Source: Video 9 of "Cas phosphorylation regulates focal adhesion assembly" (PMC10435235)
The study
The authors film human MCF10A mammary epithelial cells attaching to and spreading on collagen I, and test what signalling through the adaptor protein Cas does in focal adhesion assembly.

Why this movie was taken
It compares control cells with cells given one of two inhibitors, added just before seeding. Cas is tagged with mScarlet at its own gene (magenta); vinculin, a focal adhesion protein, is expressed as a YFP fusion (green); overlap looks white. Imaging is live two-colour TIRF, which shows only signal close to the glass. Four panels: top left DMSO (solvent control), top right EHT1864 (Rac1 inhibitor, 10 µM); bottom left DMSO, bottom right DPI (inhibitor of the NADPH oxidase that makes reactive oxygen species, 10 µM). Frames are 20 s apart, with no printed clock; recordings in the study last about 30 min. Scale bars 10 µm; top and bottom rows are at different magnifications. The bottom panels are black in the last frame while the top ones still show images.

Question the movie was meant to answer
Does blocking Rac1 or reactive oxygen production change how cells spread, or where and when Cas and vinculin signals appear?

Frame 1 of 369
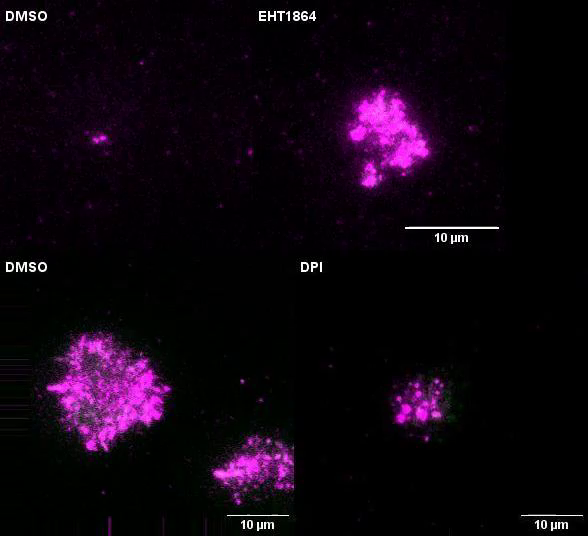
These epithelial cells are settling onto collagen I, which they grip through integrins (mainly α2β1 in other collagen-binding cells). Clustered integrins recruit talin, kinases and adaptors. From other work, Src-family kinases phosphorylate Cas, which then recruits Crk and DOCK180 to activate Rac1. Rac1 drives the branched actin that pushes the edge outward and can also activate some NADPH oxidases, whose reactive oxygen can inhibit phosphatases and so sustain kinase signalling. Vinculin binds talin and actin, reinforcing adhesions as they bear load. EHT1864 and DPI test whether these two outputs of Rac1 are needed for spreading and for vinculin to join Cas; DPI also hits other flavoproteins.

At this moment Cas is clustered at the collagen contacts almost without vinculin, which suggests early adhesions where Cas arrives before vinculin, although display scaling could hide weak vinculin. The cells start at different stages. The upper control touches down at only a couple of Cas spots, whereas the lower control already has a contact about 19 µm wide with Cas clusters concentrated toward its margin. The EHT1864 cell has a coalesced Cas patch 8–10 µm across, and the DPI cell has separate puncta with a faint vinculin haze to one side. Clustering Cas therefore seems possible under either inhibitor, but footprint sizes cannot yet be read as drug effects.

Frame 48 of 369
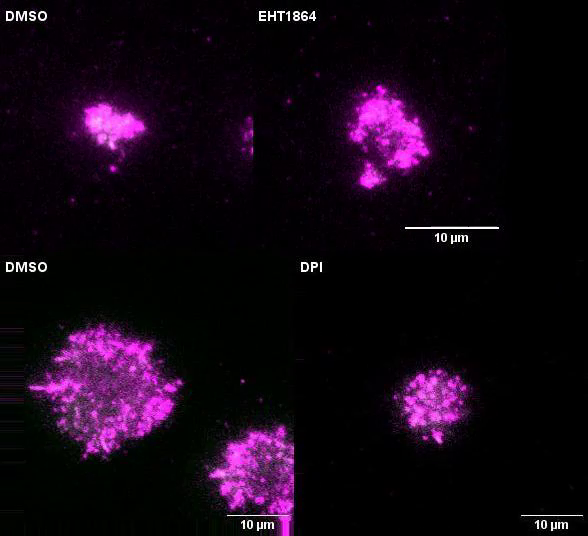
The control cells are enlarging their grip on collagen, probably by a positive loop in which new integrin clusters recruit Cas and Cas-driven Rac1 activity pushes membrane onto fresh collagen. The upper control's contact grows from about 2 to 6–7 µm, adding Cas clusters beside the first ones. Its paler core suggests vinculin is starting to join the older adhesions, though saturated Cas makes this tentative. The lower control's body widens from about 18 to 20 µm (about 25 µm counting its spikes), a gain of roughly a third in area, keeping Cas at its margin and in radial spikes while its centre thins, consistent with adhesions turning over behind the advancing edge.

The EHT1864 cell keeps its outline while its Cas patch loosens inside, so its adhesions remodel without outward extension, as expected if Rac1 drives protrusion. The DPI cell does spread, from about 9 to 12 µm, as more Cas puncta fill a round footprint. The vinculin haze beside it did not fade: Cas entered that area at once and the cell spread over it. A pale vinculin signal now lies across the footprint and on some Cas puncta, so early vinculin arrival is possible with DPI, though it forms no streaks. Different starting stages still limit comparison.

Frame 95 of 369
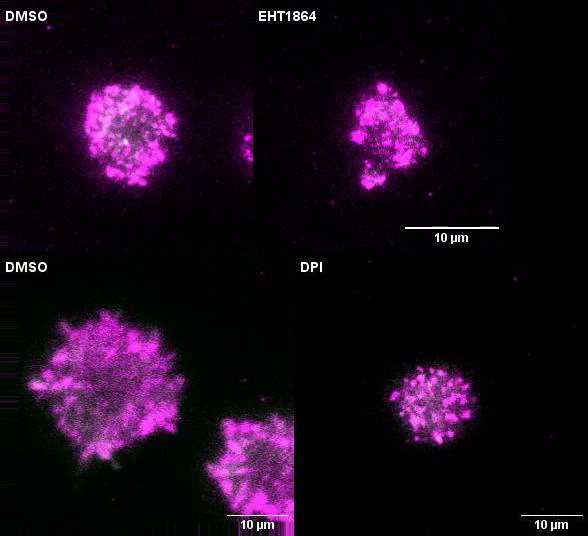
The upper control cell has moved from a patchy foothold to isotropic spreading: its contact grows from 6–7 to about 10 µm and becomes nearly round. A detached Cas spot beside it was joined to the main contact early on, as new clusters filled the gap, fitting the idea that each integrin cluster seeds further protrusion. Cas now thins in the centre and stays dense at the rim, while pale spots persist in the older part, strengthening the case that vinculin joins after Cas, probably as actin begins to pull.

The lower control also keeps spreading, its body growing from about 20 to 23 µm, mostly by filling in between its earlier spikes. Its marginal Cas clusters merge into broader radial adhesions, some paler with vinculin; its softer interior may partly be focus drift.

The EHT1864 cell covers the same area as before while its Cas clusters loosen and shift, so loss and renewal of Cas roughly balance without the outward push expected from Rac1. The DPI cell creeps from about 12 to 13–14 µm. Its Cas puncta stay discrete, with a grey vinculin haze between them and a few pale puncta, most clearly one at its lower margin, but no vinculin streaks.

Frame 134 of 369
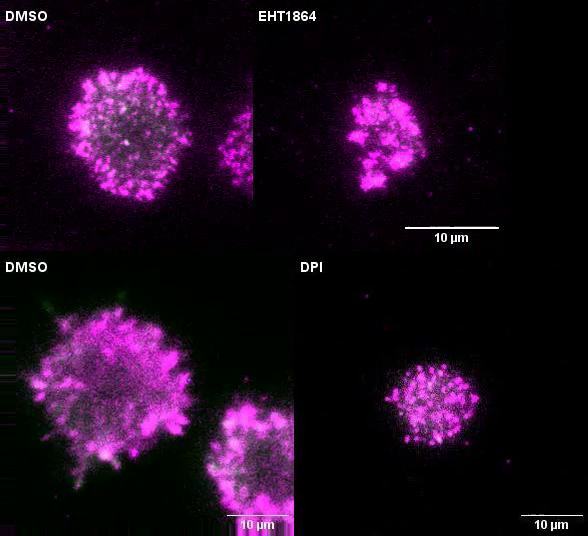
The upper control cell keeps spreading in all directions, its contact growing steadily from 10–11 to 13–14 µm, while Cas reorganises into a ring. New clusters form at the advancing rim as older ones shrink behind it, leaving small pale puncta in a grey interior. This supports rim assembly with inner turnover and Cas-to-vinculin maturation, though diffuse vinculin near the glass probably contributes to the grey. The neighbour of the lower control makes a similar ring, so the pattern recurs. The lower control is still spreading too, its body growing from about 23 to 25 µm, and it sends out thin, pale projections, some vinculin-rich with little Cas. These may be filopodia containing soluble vinculin rather than adhesions.

The EHT1864 cell gains only about a tenth in area, largely because its Cas clusters enlarge and bridge the gap to the small outlying patch. Cas can thus still assemble within the existing footprint, while outward spreading is limited to a slow creep. The DPI cell creeps from 13–14 to 14–15 µm, still with discrete Cas puncta and no clear ring, so its adhesions look less reorganised than the upper control's at similar size.

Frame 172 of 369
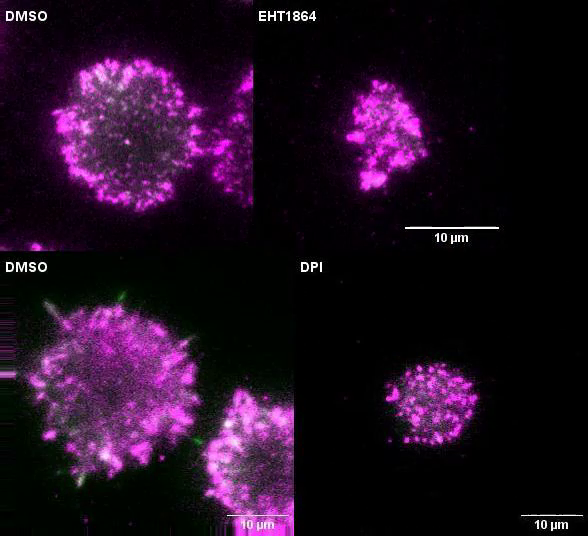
The upper control cell is converting its Cas ring into layered adhesions. Its contact grows from 13–14 to about 16 µm in some 3 min, and new Cas clusters keep marking the outer edge. Behind them, most clearly on two sides of the cell, adhesions turn into pale radial streaks with Cas at the outer tip and mixed Cas and vinculin inward. This outside-in order is the best support yet for Cas arriving first. Vinculin probably follows as rearward actin flow loads the adhesion. The same cell now nearly meets a spreading neighbour, whose Cas clusters show almost no vinculin signal. Cells in this field may therefore differ in how much tagged vinculin they make, so missing vinculin need not mean an immature adhesion.

The lower control's body grows from about 25 to 27 µm, while its neighbour's marginal adhesions also pale. Its vinculin-rich projections brighten and new ones appear. The older ones stay in place, so they may be anchored filopodia rather than free ones filled with soluble vinculin, as I suggested.

The EHT1864 cell reshuffles Cas into finer clusters with a slight interior haze, but does not advance. The DPI cell has stalled at about 15 µm, with discrete Cas puncta and no paired vinculin streaks, so its adhesions may not be maturing.

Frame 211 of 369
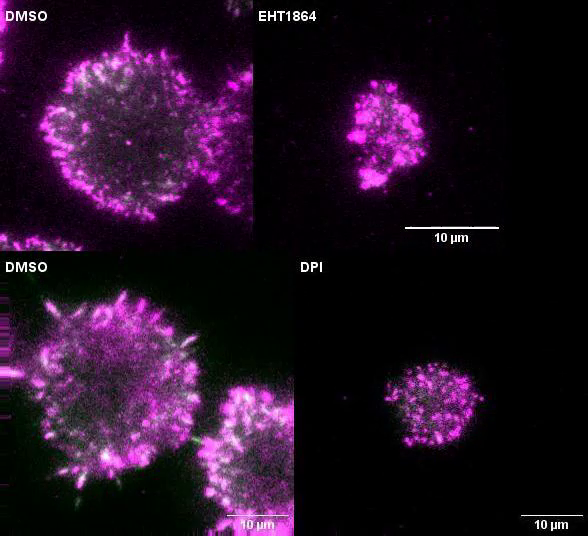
The lower control now spreads more slowly, still creeping from about 27 to 29 µm along one axis, while it stabilises its vinculin-rich projections. The projection at its top starts with vinculin and little Cas, turns pale as Cas joins, then becomes Cas-rich, and others gain Cas too while new ones sprout. This qualifies the Cas-first picture: at these projections Cas becomes prominent after vinculin. Perhaps filopodia carry vinculin outward before their integrins engage collagen and cluster Cas. A Cas-rich neighbour also reaches its outer flank, opposite the first neighbour.

The upper control still spreads, from about 16 to 17–18 µm on its long axis, and extends a Cas-rich spike. On one flank its Cas separates into an outer rim and a fading inner arc, consistent with assembly ahead of turnover. Where it meets its neighbour, the dense Cas rim breaks up, perhaps because cell contact locally suppresses protrusion, although overlap obscures the boundary.

The EHT1864 cell regroups Cas into coarse clusters within an unchanged outline. The DPI cell stays at 15–16 µm with finer, dimmer Cas puncta, possibly partly bleaching or focus drift, and without paired vinculin streaks.

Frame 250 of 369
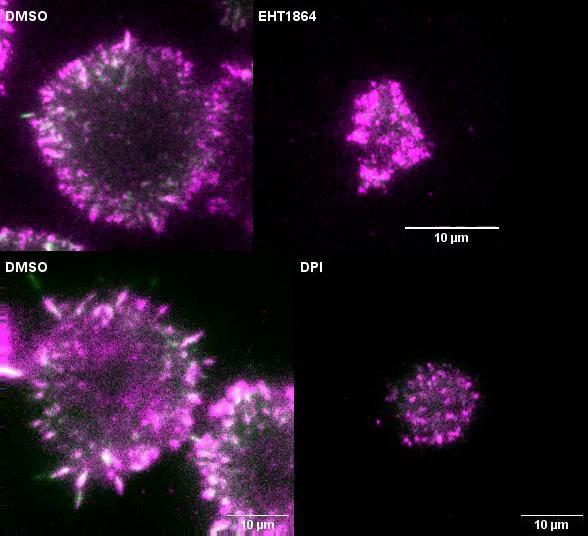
The control cells now make vinculin-led projections in both recordings, which strengthens the idea of a second, vinculin-first route to adhesion. In the lower control, a faint vinculin projection on the lower margin becomes Cas-rich, and new vinculin-only ones appear beyond the edge. The upper control grows its own on the outer flank. Probably these are filopodia whose integrins cluster Cas once they engage collagen.

The upper control still spreads, from 17–18 to about 19–20 µm, as Cas clusters renew at its rim, pale radial streaks follow inward and interior Cas clears. Its neighbour's Cas thins where they meet, consistent with local adhesion loss at cell contact. The lower control's main footprint barely changes.

The EHT1864 cell sharpens into straight edges between Cas-rich corners with little net advance, perhaps because actin tension pulls between anchored points. The DPI cell stays near 15 µm; its Cas puncta dim, especially on one flank, still without vinculin streaks. Turnover, bleaching or focus drift could explain this dimming.

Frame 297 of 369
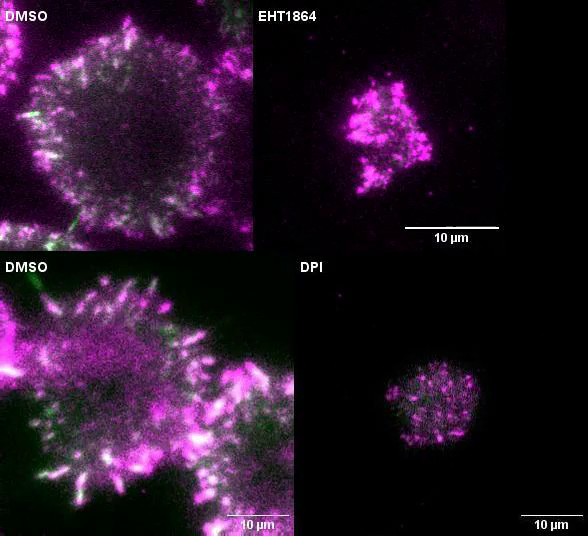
The control cells are joining up with neighbours while their adhesions mature. The lower control and its neighbour close the last gap between them, yet Cas and vinculin stay bright along the junction. On its opposite flank a second Cas-rich neighbour presses in, and a diffuse Cas band extends from that side over the cell's interior, so some of this Cas may belong to an overlapping cell. My idea that contact suppresses adhesions is therefore not general, although overlapping footprints may add to this brightness.

The upper control gains about 2 µm, to roughly 21 µm, and its rim shifts from dense Cas clusters to sparser, paler radial streaks. Probably renewal is slowing while load-bearing adhesions keep vinculin. Its vinculin-led projection lengthens and gains Cas, most clearly at the outer end, and a new vinculin-rich one grows toward the cell below. In the lower control, a faint vinculin projection along the top edge also turns pale, but the one at its upper corner remains nearly Cas-free, so vinculin does not always lead to Cas clustering.

The EHT1864 cell reshuffles Cas within an almost fixed outline. The DPI cell stays near 15 µm; its Cas puncta keep dimming without losing contrast, while the vinculin haze barely changes. That favours bleaching or loss of Cas over focus drift. It still lacks vinculin streaks.

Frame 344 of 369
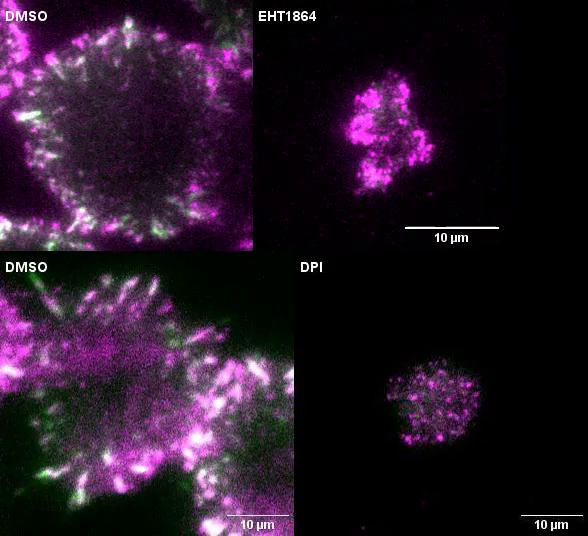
The control cells are now maturing adhesions more than spreading. The upper control adds only about 1 µm in nearly 4 min, reaching about 22 µm. Its vinculin-rich projection toward the cell below gains Cas, and mixed clusters build at its base where the cells meet, repeating the vinculin-first route. In the lower control, the top-edge projection becomes Cas-rich too. The one at the upper corner, which I called nearly Cas-free, now pales from its base outward while its tip stays mostly vinculin. This suggests that Cas joins progressively along the shaft. It differs from myosin-X filopodia, where Cas is concentrated at the tip and vinculin is detected in most (PMC6345628), so these projections may instead be thin, elongating adhesions.

Two adhesions on the lower control's lower margin go the other way, from Cas-rich to paler and more vinculin-rich. Cas probably leaves faster than vinculin, which actin tension may help retain, so a vinculin-rich streak is not necessarily a new one.

The EHT1864 cell's Cas patch separates into coarse lobes with a clearer gap between them and a faint vinculin haze inside, without measurable advance. The DPI cell remains near 15 µm, with small, discrete Cas puncta and no vinculin streaks.

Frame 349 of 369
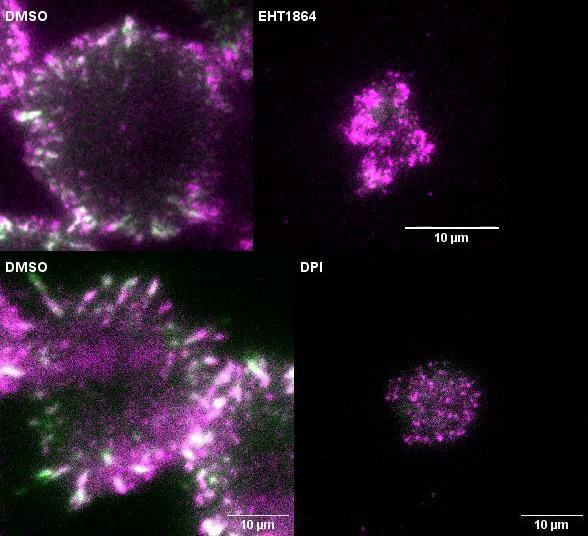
The cells hold their adhesions steady over this step, which is a single 20 s interval. All four footprints keep their size, so in the controls turnover is too slow to produce measurable spreading in this time.

The lower control's lower-margin projection looks more vinculin-rich at its outer end, with a thin vinculin extension beyond it. The balance of Cas and vinculin at that tip has swung at least as widely over the preceding minutes, so this is within its usual fluctuation and does not show Cas leaving or vinculin arriving. The upper-corner projection keeps Cas toward its base and vinculin at its tip, so the outward Cas gain I described does not clearly progress.

The EHT1864 cell keeps the same Cas lobes, and the grey haze between them, probably weak vinculin, persists without forming streaks. The DPI cell still has only discrete Cas puncta. Their finer appearance arrives together with a grainier image, so it is not good evidence of adhesion disassembly.

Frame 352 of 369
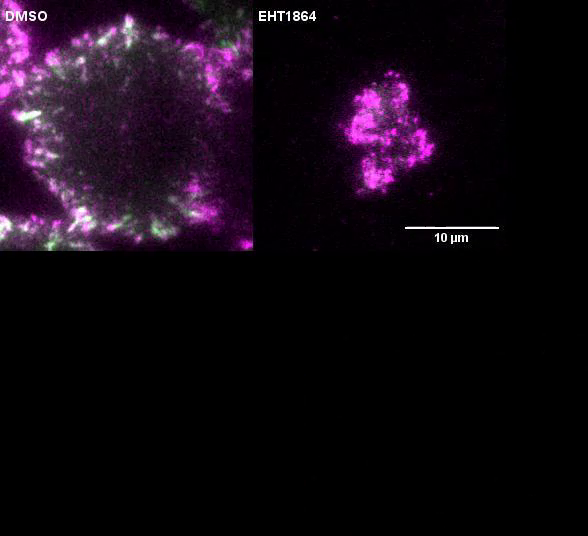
The upper control cell is holding its spread footprint near 22 µm while its rim adhesions keep exchanging components. Paired Cas and vinculin streaks persist around the margin. Near its lower edge one cluster becomes slightly more vinculin-rich, and the Cas patches beside the right-hand neighbour look more distinct, but after one 20 s step both changes are small enough to be flicker. The EHT1864 cell also keeps its outline. Cas stays in the same coarse lobes with slight thinning between them, and still no vinculin streaks form, so adhesion remodelling continues without measurable protrusion in this step.

The lower recording has ended, so its blank panels do not mean that the cells detached or lost Cas and vinculin. The DPI cell was last seen near 15 µm, with discrete Cas puncta and no vinculin streaks. It nearly tripled its contact area and then stalled, whereas the EHT1864 cell only crept, gaining about 15% in area and going from 11 to 13 µm along its long axis in 27 min. That difference is only suggestive, because each drug is represented by one cell and the starting stages differed.

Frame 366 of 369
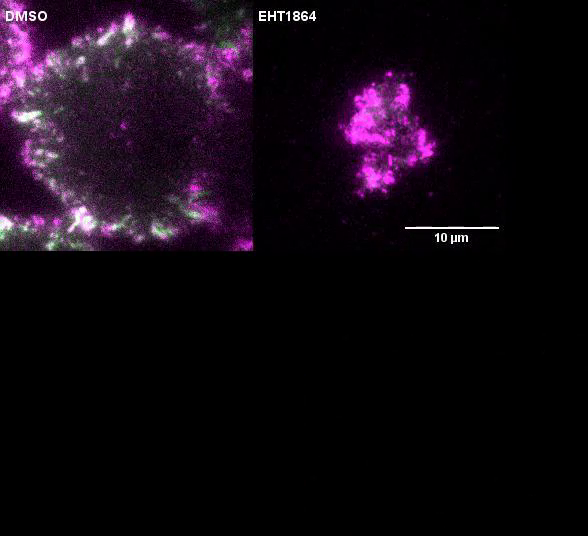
The upper control cell shows no measurable spreading over this last minute and is remodelling adhesions within a footprint of about 22 µm. Cas thins slightly along the flank facing its right-hand neighbour, so the more distinct patches I noted there did not last. At the lower corner nearest that neighbour, vinculin-bearing radial streaks remain inward of a persistent Cas patch. This fits the outside-in order seen during spreading, probably with actin tension retaining vinculin as Cas exchanges. The strong mixed adhesion at the contact with the cell below persists, again showing that cell contact does not always remove adhesions. A small Cas spot in the otherwise sparse interior, faint before, stands out in this grainier image; it could be a ventral contact or a vesicle near the glass, but its brightening rests on one image.

The EHT1864 cell still reshuffles Cas close to its old outline, its upper lobe becoming more compact, without vinculin streaks. In this cell, Cas clustering and rearrangement thus continue without the wide spreading and paired vinculin seen in the control. A need for Rac1 would explain both, but Rac-deficient fibroblasts still spread and form vinculin adhesions (PMC3817791), so this one cell cannot establish it.

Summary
Epithelial cells grip collagen through integrin clusters that recruit Cas, and Cas signalling to Rac1 probably pushes the edge onto fresh collagen. Each image is shown for four or five movie frames, so the film holds 86 time points, about 28 min at 20 s each; the lower panels end about 1 min earlier.

The upper control went from about 2 µm of Cas spots (frame 1) to a 13–14 µm Cas ring (frame 134, 10 min), about 19–20 µm (frame 250, 19 min) and about 22 µm (frame 344, 27 min). New Cas clusters formed at the rim, vinculin-containing radial streaks followed inward and the interior cleared. Growth slowed in the last 5 min. The lower control began already spread, yet its contact area still more than doubled in the first 15 min, from about 18 to 28 µm across, before it slowed and matured its adhesions and projections.

The EHT1864 cell kept remodelling Cas and crept from about 11 to 13 µm along its long axis, gaining 15–20% in area. The DPI cell nearly tripled its area, from about 9 to 15 µm across by frames 134–172 (10–13 min), then stalled while its separate Cas puncta dimmed.

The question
Partly. Both inhibitor-treated cells clustered Cas but reached smaller footprints than either control and formed no clear paired vinculin streaks. Vinculin was not absent: the DPI cell showed a haze and some pale puncta from early on, and the EHT1864 cell a faint late haze. The top row shows the contrast best in frames 1, 134, 250 and 366. The DPI cell shows it in frames 134, 250 and 344; blank lower panels later are not data. Within the upper control, Cas mostly preceded vinculin, and another control cell from the study shows the same order.

This fits Rac1 and reactive oxygen acting downstream of initial Cas clustering and promoting spreading and vinculin-rich maturation. It does not prove it: there is one cell per drug, starting stages differed, and DPI hits other flavoproteins. Tagged vinculin probably varies between cells: the upper control's right-hand neighbour has plentiful Cas clusters but almost no vinculin signal. Rac-deficient fibroblasts can also spread and form vinculin adhesions (PMC3817791).

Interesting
1. Control projections often carried vinculin before prominent Cas (frames 134–344); on the upper control's flank Cas caught up about 2 min later. This suggests a second route to adhesion. I am moderately confident in the order, less so in a filopodial identity, because Cas is concentrated at the tips of myosin-X filopodia (PMC6345628), whereas at the lower control's upper corner it spread from the base. Image myosin X, talin and active integrin alongside Cas, and test a vinculin mutant that cannot bind talin.

2. The inhibitor-treated cells differed: the EHT1864 cell kept coarse, shifting Cas lobes, while the DPI cell spread and then stalled with discrete puncta. Rac1 may drive expansion, with reactive oxygen needed more for adhesion maturation. Confidence is low. Film many cells from first touchdown with Rac1 and NADPH oxidase knockdowns, matched for vinculin level, and measure Cas turnover by photobleaching.

3. Adhesions at neighbour contacts behaved differently. Cas thinned on the upper control's right flank, but mixed adhesions persisted at its lower contact and along the lower control's junction (frames 297–366; lower row to 349). Local cadherin signalling or tension may decide. Confidence is low because footprints overlap, including a second neighbour that pressed in on the lower control. Label each cell's membrane separately, block E-cadherin and map traction.

